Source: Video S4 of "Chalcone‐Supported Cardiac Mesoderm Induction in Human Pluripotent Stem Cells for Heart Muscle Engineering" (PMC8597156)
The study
The authors differentiate human embryonic stem cells (HES2 line, HES2-ROSA26-RFP) towards heart muscle in 2D culture. Their standard protocol gives activin A, BMP4, CHIR99021 and FGF2 for the first 3 days (mesoderm induction), followed by the Wnt inhibitor IWP4. They test whether small molecules called chalcones can stand in for BMP4.

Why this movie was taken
It is one of a set of live recordings on culture day 22, comparing cultures made without BMP4, with BMP4, or with one of three chalcones instead. Here BMP4 was replaced by 4-fluoro-4'-methoxychalcone (compound 5a). Single panel, greyscale transmitted-light view that looks like phase contrast; no fluorescent marker is shown. The label is present in the first frame and absent from the last. The dark curved edge at the right is probably the edge of the microscope field. Frame interval, playback speed and scale are not given.

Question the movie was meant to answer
Do cells differentiated with compound 5a in place of BMP4 show spontaneous contractile movement on day 22, and if so, where in the field and how coordinated is it?

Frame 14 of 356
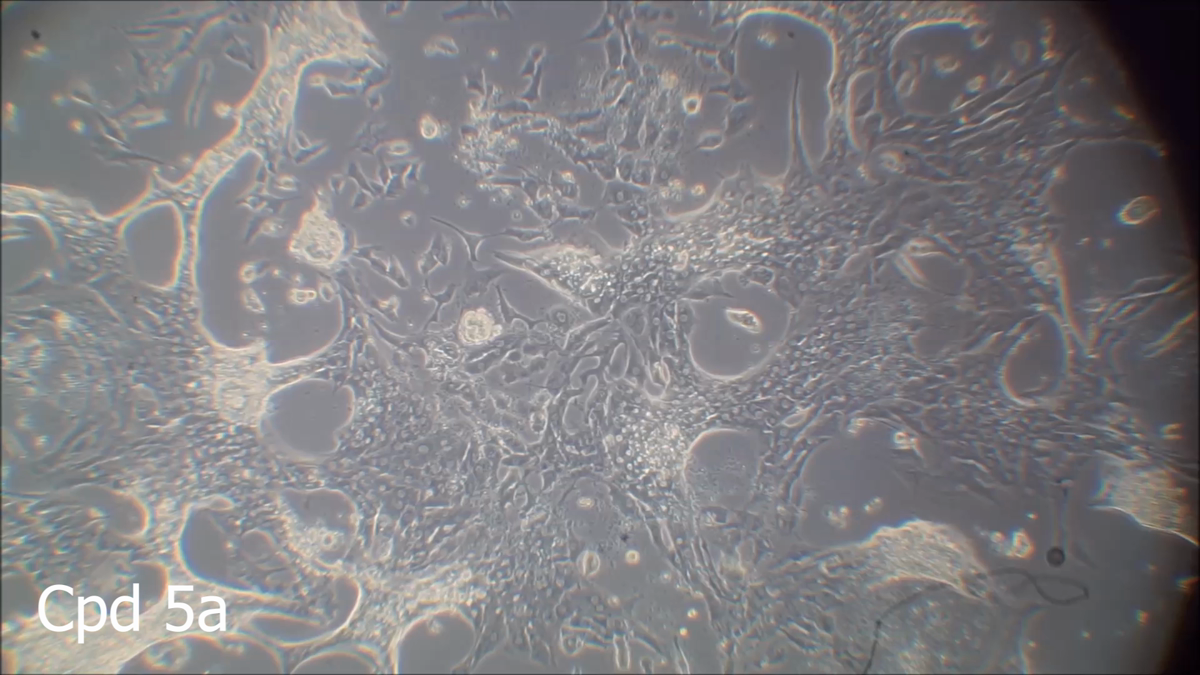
This is a day-22 culture derived from human embryonic stem cells and steered toward heart muscle. Normally activin A, BMP4, Wnt activation by CHIR99021 and FGF2 push the cells into mesoderm, and IWP4 then blocks Wnt secretion so that some of it can become cardiac. Here compound 5a replaced BMP4, which normally signals through SMAD1/5/8, so the test is whether a working muscle program still emerged. In cardiomyocytes known from other work, spontaneous depolarisation admits calcium, the sarcoplasmic reticulum releases more, and sarcomeres shorten; gap junctions pass the excitation on, so coupled cells beat together.

At this moment the cells form a connected but uneven network. Thick, phase-bright cords and mounds, probably several cells deep, join sheets of small, crowded cells, while flatter spindle-shaped cells, possibly fibroblast-like or other non-muscle cells, spread between them. Smooth, curved tissue margins around sparsely populated gaps suggest cords held under tension between anchorage points. Scattered round, refractile cells are probably detached or dying. The continuous cords could carry force or excitation between regions, but morphology alone does not identify cardiomyocytes, and one frame cannot show beating. Rhythmic, recurring shortening of the tissue would be the evidence to look for.

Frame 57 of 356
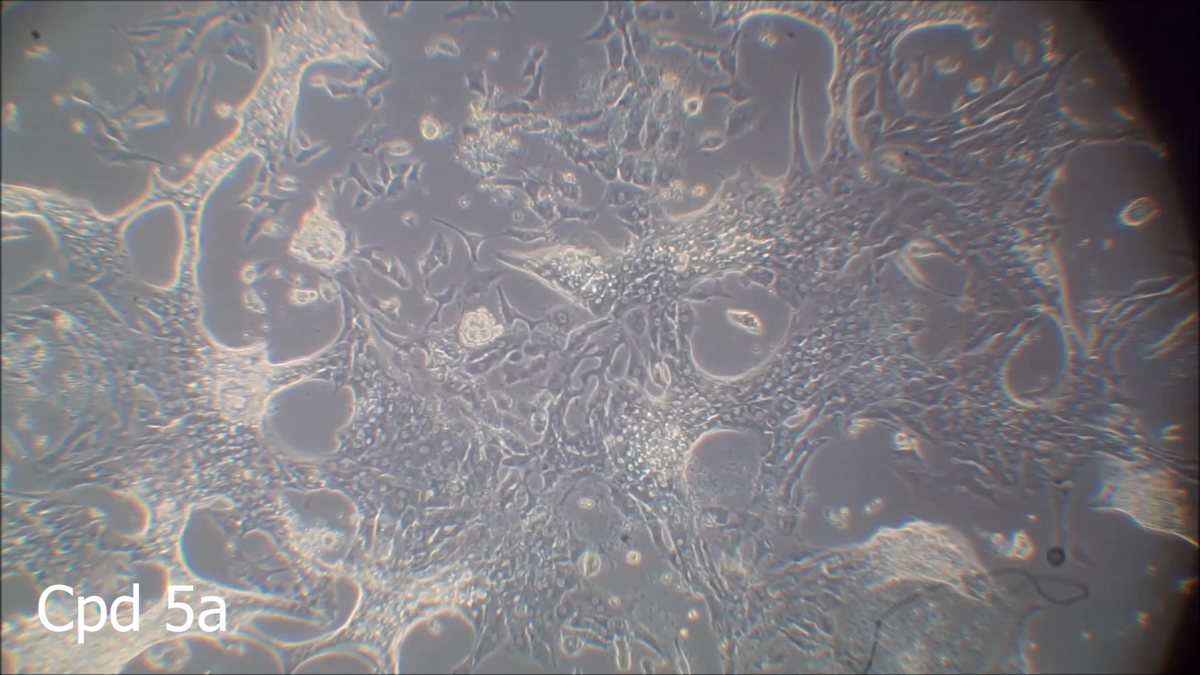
The culture is mechanically at rest over this interval, so if it contains heart muscle this is the pause between beats. The junction, the central mound, the bright central band, the lower-left sheet and the mounds on the right all keep their spacing, and nothing is remodelled: growth and migration are too slow to register here. The whole field slides very slightly, with unattached cells moving as much as the cords, which is the dish or camera moving and not tissue pulling. The compact clump near the centre-left does not shift relative to its neighbours.

Stillness does not argue against cardiomyocytes. Between beats their calcium is back in the sarcoplasmic reticulum, cross-bridges are detached, and the tissue holds only the resting tension set by actomyosin and adhesions, which would keep the gap margins smooth and curved as they are. The test is what follows such a pause: many sites shortening together, with a delay that grows along the network, and then recoiling.

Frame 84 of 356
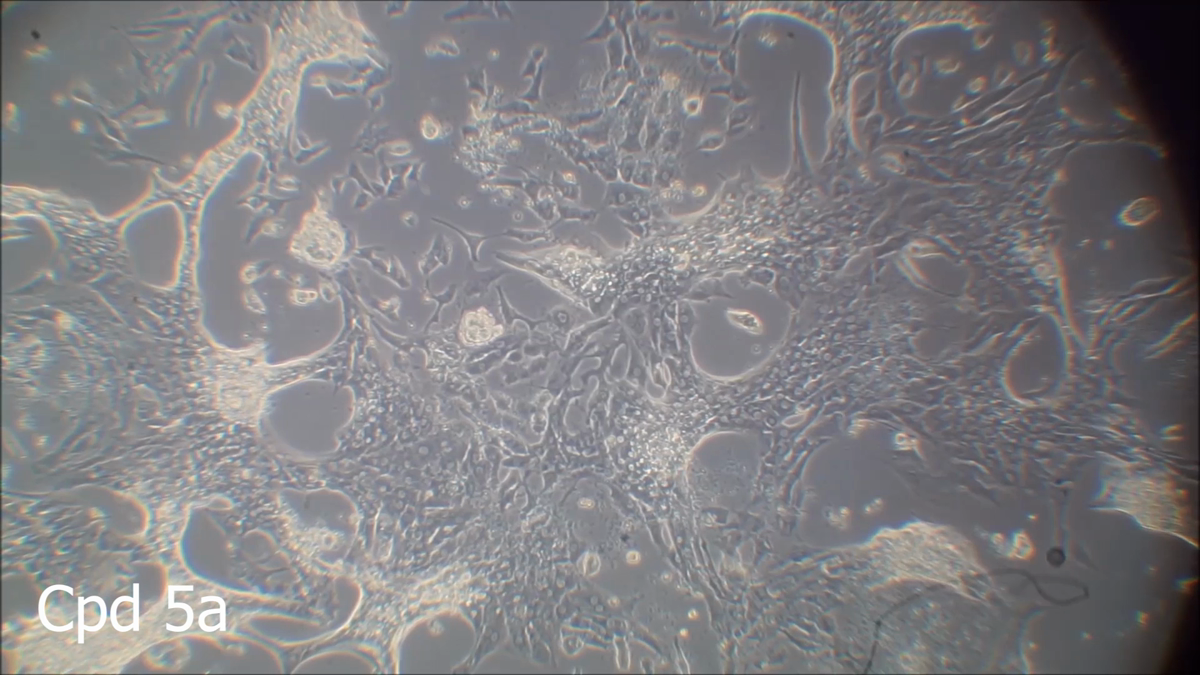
The culture beats. A wave of contraction starts in the right-hand strands a few frames into this interval, reaches the bright central band and then the central mound, and arrives at the cord along the lower edge, the left-hand junction and the lower-left sheet about 12 to 14 frames after the right. By the end nearly all of these sites are shortened at once. At each, cells are drawn in toward a local centre, while unattached cells and the open gaps between sites barely move, so this is not the dish shifting. The margin of the rounded gap is pulled outward toward the junction by about 2% of the gap's width.

Many sites shortening in sequence within a few frames fits cardiomyocytes excited one after another, each depolarisation releasing calcium and shortening sarcomeres. The ordered delay suggests excitation passed along the tissue through gap junctions, though electrical activity is not recorded. The mound at the lower right joins last, so it may be reached by a longer or weaker path. Inward pull at several separate foci also suggests that contractile cells are clustered, with passive cells towed between them.

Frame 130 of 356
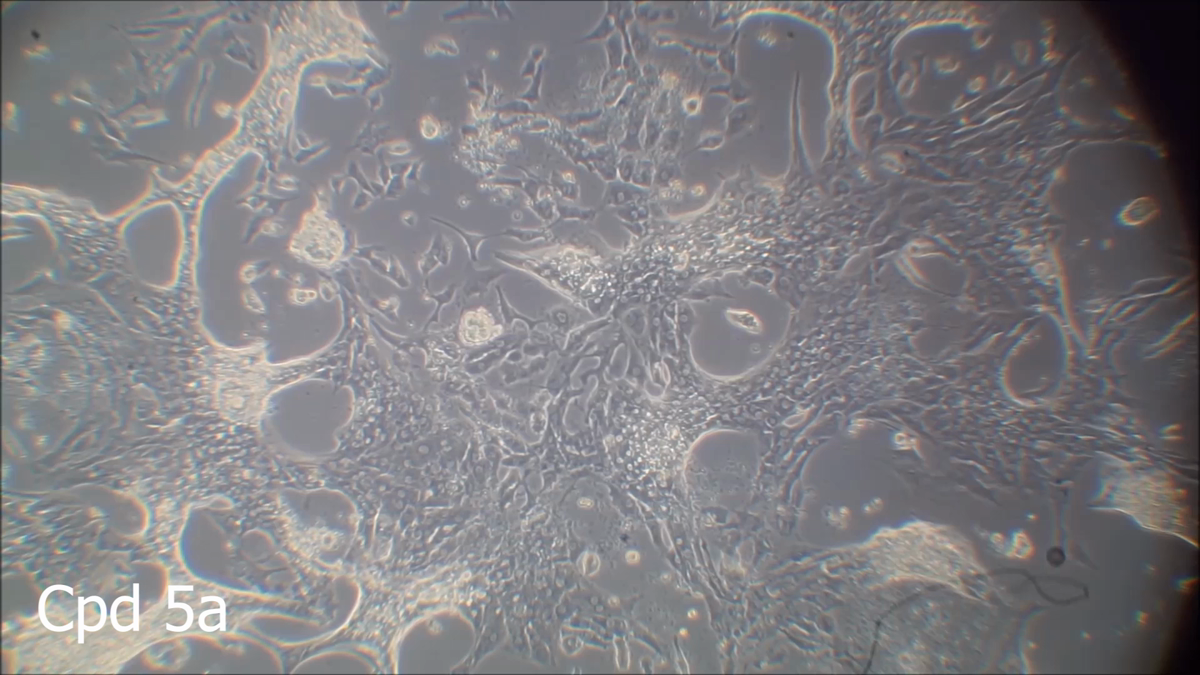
The tissue holds its contraction and then relaxes, completing one beat. The central mound lets go first, half relaxed by about frame 99, followed by the right-hand strands, the left-hand junction, the bright central band and finally the lower-left sheet near frame 110. The gap margin beside the junction returns to its resting place. In cardiomyocytes, calcium is pumped back into the sarcoplasmic reticulum, cross-bridges detach, and stretched neighbours and matrix recoil; a full return to the same position fits that cycle and excludes migration.

The sites do not relax in the order in which they contracted. The central band stays shortened for about 40 frames and the mound for about 30, so duration differs locally, perhaps through action-potential length, calcium handling or the load from attached tissue.

The mound at the lower right behaves differently. It remains about four-fifths contracted at the end, when everything else is at rest. Its cells may have a longer action potential or slower calcium removal; the frames show only the prolonged shortening.

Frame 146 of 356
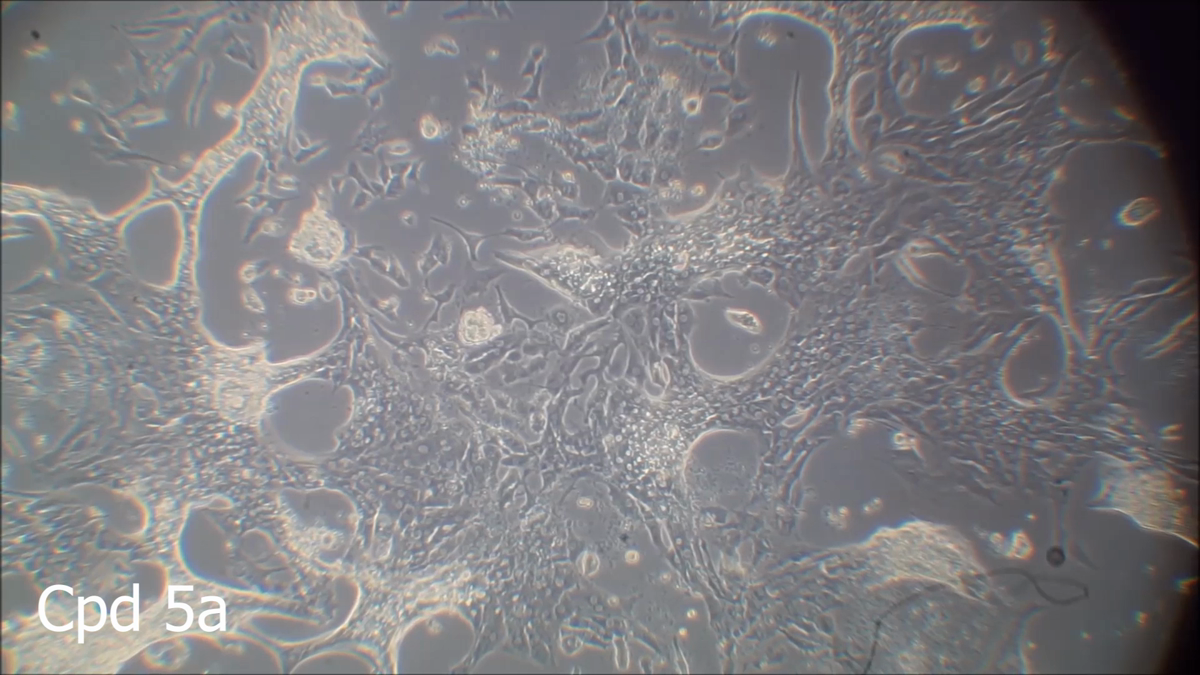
The mound at the lower right relaxes in this interval, long after the rest of the culture. It was still strongly shortened at the start and has lost most of that by the end, the last of its recoil still to come. Its contraction has lasted about 60 frames, roughly twice as long as that of the left-hand junction or the central mound. A cluster with a longer action potential, slower calcium reuptake or weak coupling to its neighbours could do this, and a long contraction would probably also mean a long refractory period.

Everything else rests. The left-hand junction, the gap margin beside it, the lower-left sheet, the central band and the right-hand strands hold their relaxed positions. The field slides slightly as a whole, carrying unattached cells with the cords, so that shift is dish or camera movement and not a new pull on the left.

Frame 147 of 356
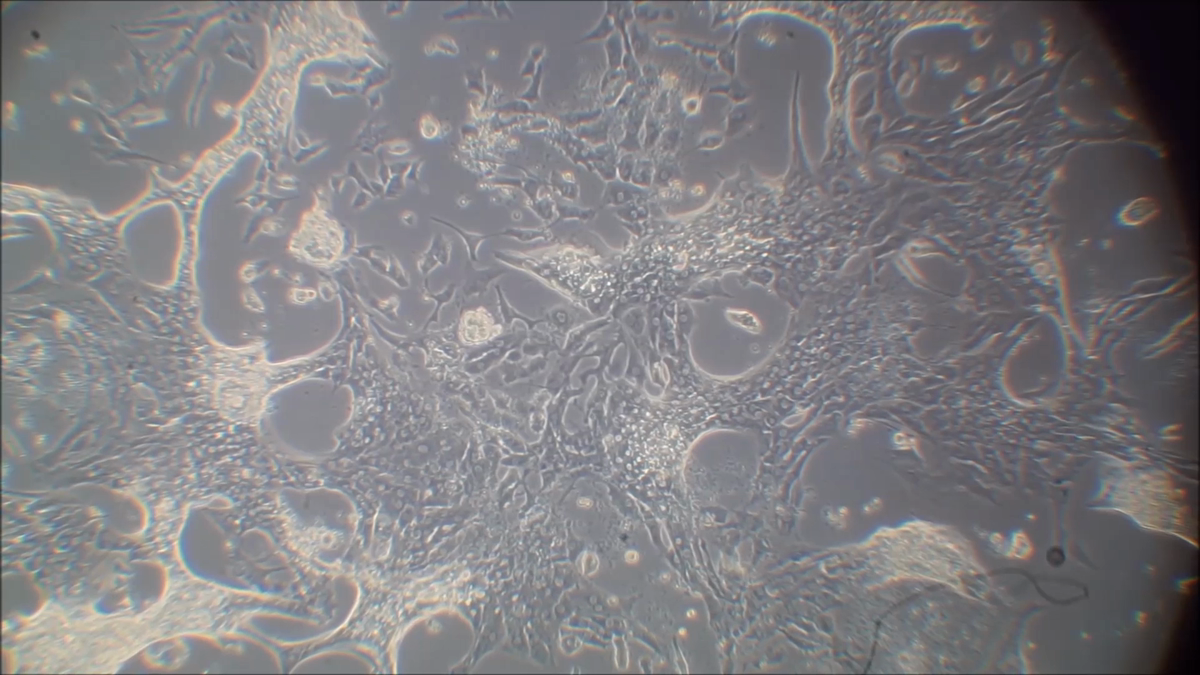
The tissue does not visibly contract or release in this single-frame step. The junction, the gap margin beside it, the lower-left sheet and the central tissue are all at their resting positions, so this is quiet tissue between beats and not tissue held at peak shortening. Only the lower-right mound has a little of its late recoil left.

The label's disappearance uncovers a thick, phase-bright cord in the lower left, with small rounded gaps along its upper side. It appears continuous with the tissue bordering the adjacent gaps, so it could anchor the lower-left sheet, transmit its pull, or contain contractile cells of its own. Its thickness and brightness suggest piled-up cells but do not identify cardiomyocytes, and its activity could not be judged properly before.

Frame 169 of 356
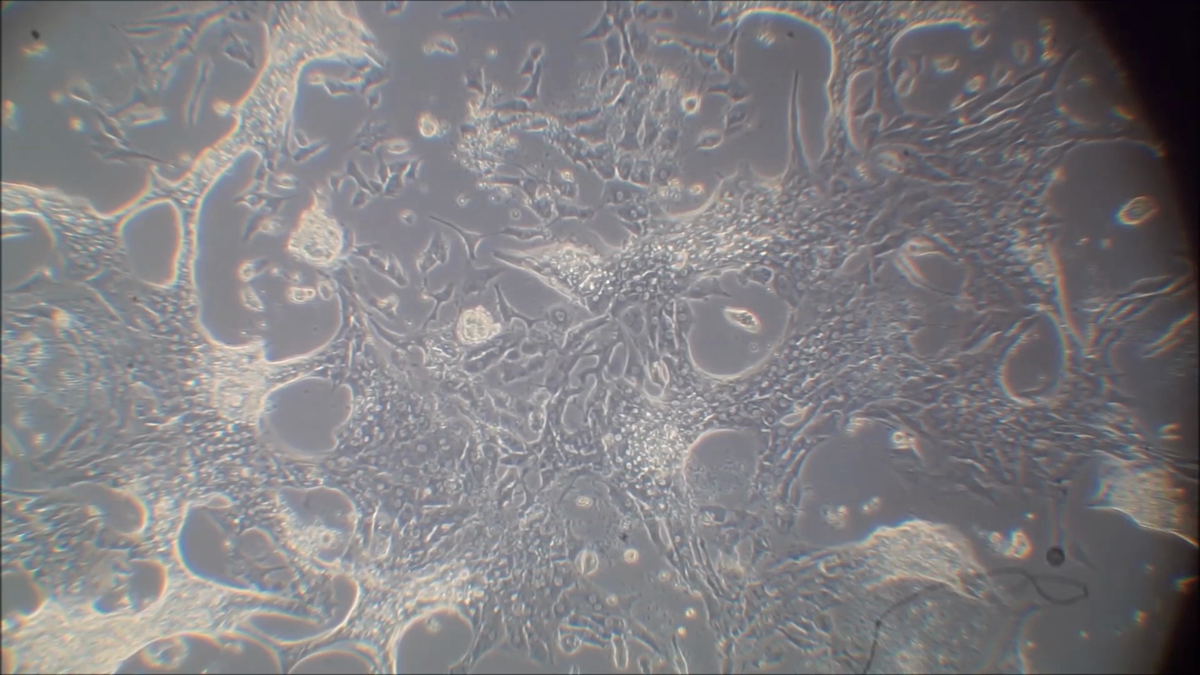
A second beat begins, again on the right. After a rest the upper right-hand strands start to shorten near frame 157, the bright central band follows within a few frames, and the central mound starts near frame 163. By the end these three are at about 80 to 90% of full shortening. The cord along the lower edge has only begun to move, and the left-hand junction, the lower-left sheet and the newly uncovered lower-left cord are still almost at rest, so the wave has been caught midway across the network.

The same order as in the first beat, starting 96 frames after it, points to a pacemaking site on the right or beyond the edge of the field, with excitation spreading leftward cell to cell. Independent cells firing by chance would not keep this order. The mechanical delay is only a proxy for the electrical wave.

The lower-right mound, which finished relaxing late, shows no response yet. The field also slides slightly as a whole, but that cannot create inward pulls confined to separate foci.

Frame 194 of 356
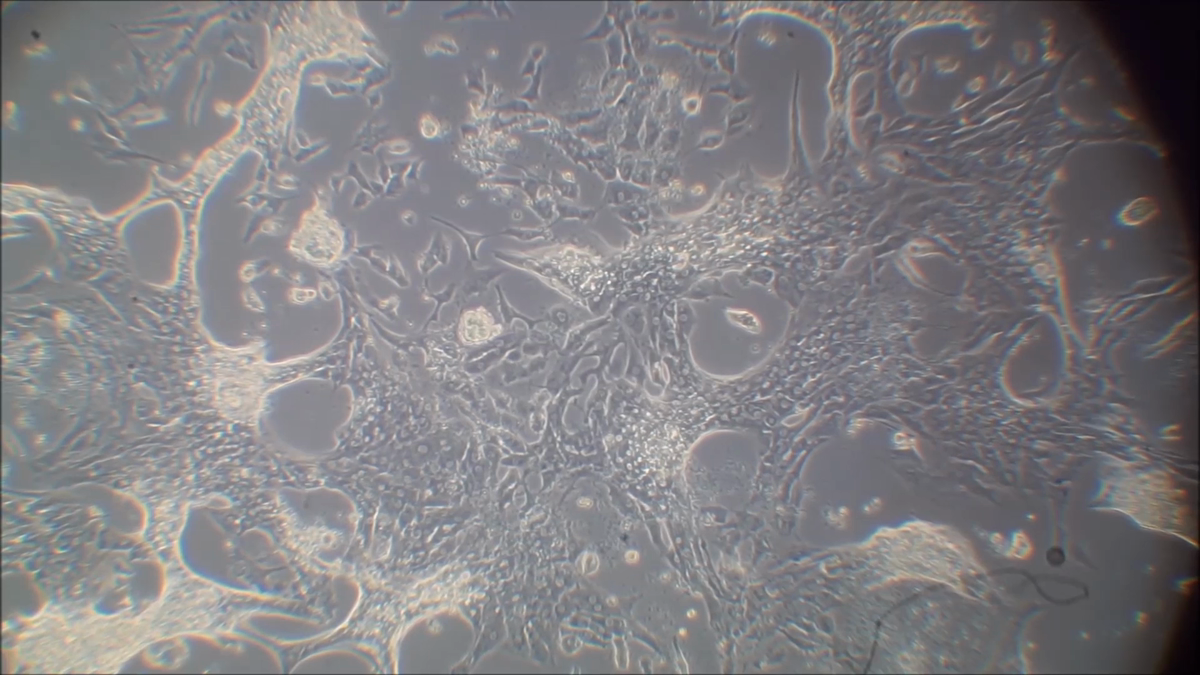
The second beat reaches the left side. The cord along the lower edge and the left-hand junction shorten early in this interval, followed by the lower-left sheet, and the margin of the rounded gap is again drawn outward toward the junction. The lower-left cord uncovered when the label disappeared shortens strongly at nearly the same time, so it moves with the beat; it probably contains contractile cells of its own, though strong towing by the sheet is not excluded.

For part of the interval almost the whole network is contracted together. By the end the central mound has relaxed halfway and some right-hand strands are also letting go, while the left-hand sites and the central band still hold. A site activated earlier is thus released earlier, except the band, which again keeps its contraction longer, a property that seems to belong to that tissue.

The lower-right mound stays at rest and misses this beat. It finished its previous long contraction only shortly before, so it may still be refractory, or the current reaching it through its connections may be too small to excite it.

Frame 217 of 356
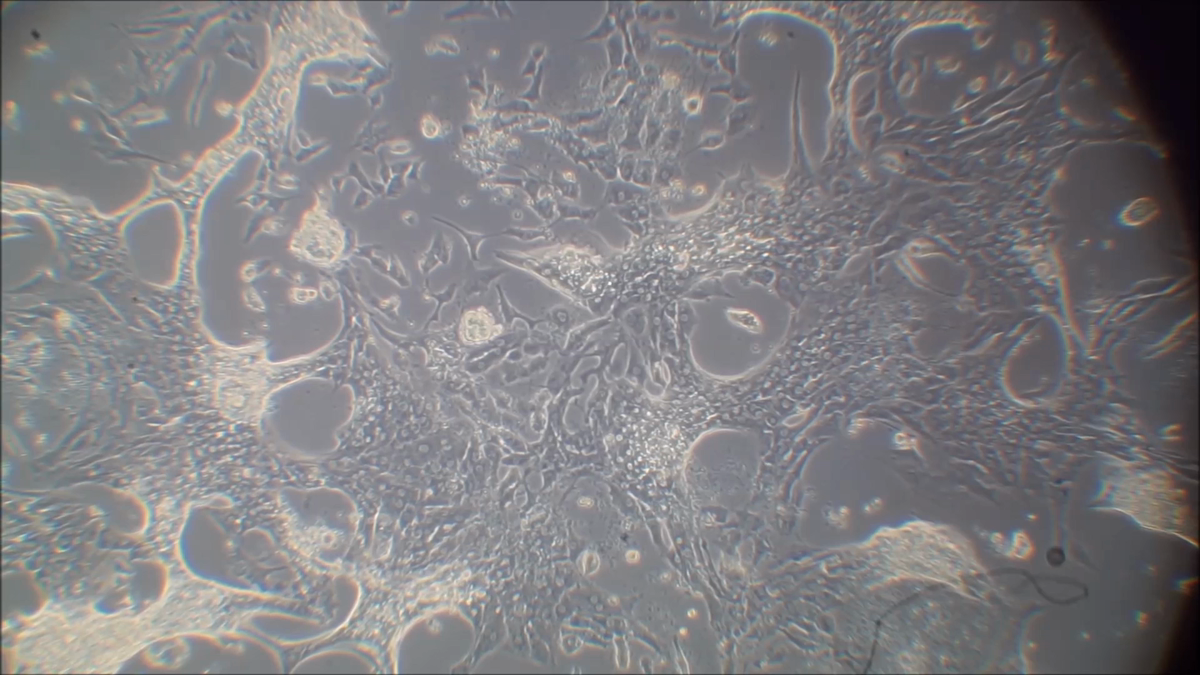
The whole network relaxes from the second beat. The right-hand strands and left-hand junction pass half relaxation near frames 200 to 201, the bright central band near 203 and the lower-left sheet near 207; the central mound was already halfway there and completes its return. The gap margin beside the junction moves back inward to its resting place. The thick lower-left cord is slowest and is still partly shortened at the end, perhaps because many stacked cells or heavy attachments slow its recoil.

Sites on both sides and in the centre returning to where they began is what calcium reuptake and cross-bridge detachment would produce, helped by stretched neighbours and matrix. The junction and the central band stayed contracted for about as many frames as in the first beat, so the twitch is reproducible and its duration differs by site.

The lower-right mound takes no part, as expected if the wave never excited it.

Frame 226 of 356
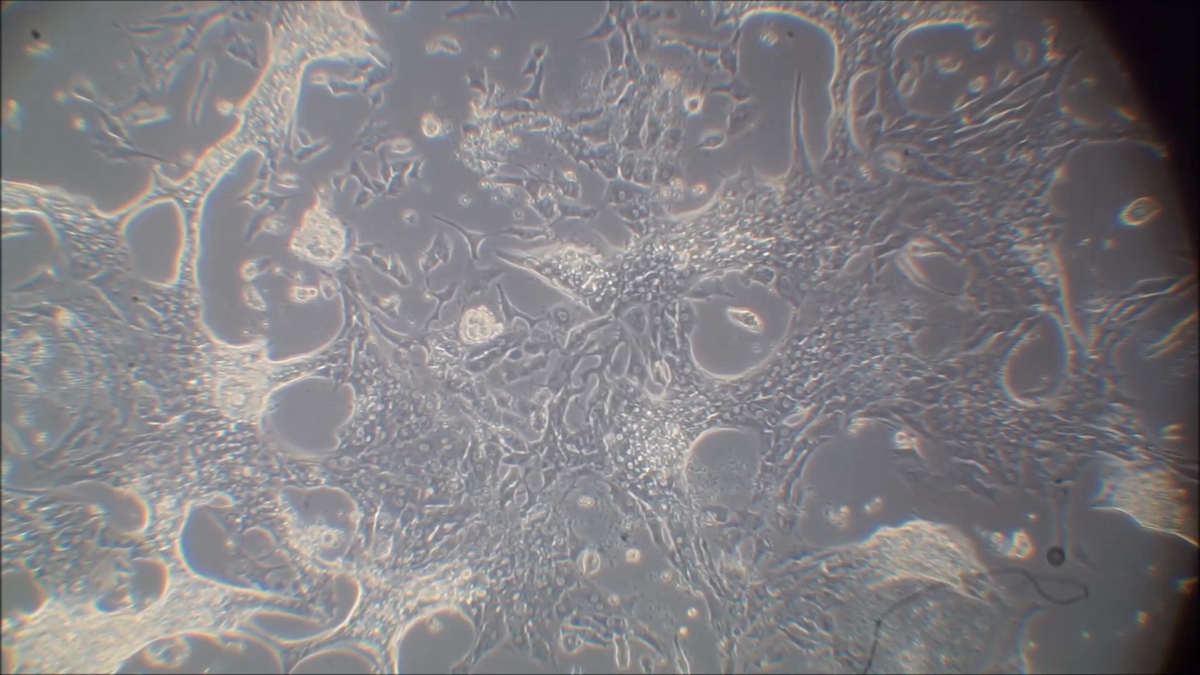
The culture settles into rest. The thick lower-left cord completes most of its slow recoil from the second beat, and small residual tensions in the lower-left sheet and right-hand strands fade away. No site shortens.

The gap margin beside the junction does not pull inward on its own. The field slips abruptly as a whole in this interval, taking unattached cells and cords with it, so dish or camera movement accounts for the shift. The direction of the margin therefore keeps its simple meaning: outward, toward the junction, when the muscle-like cells there shorten, and inward when they release.

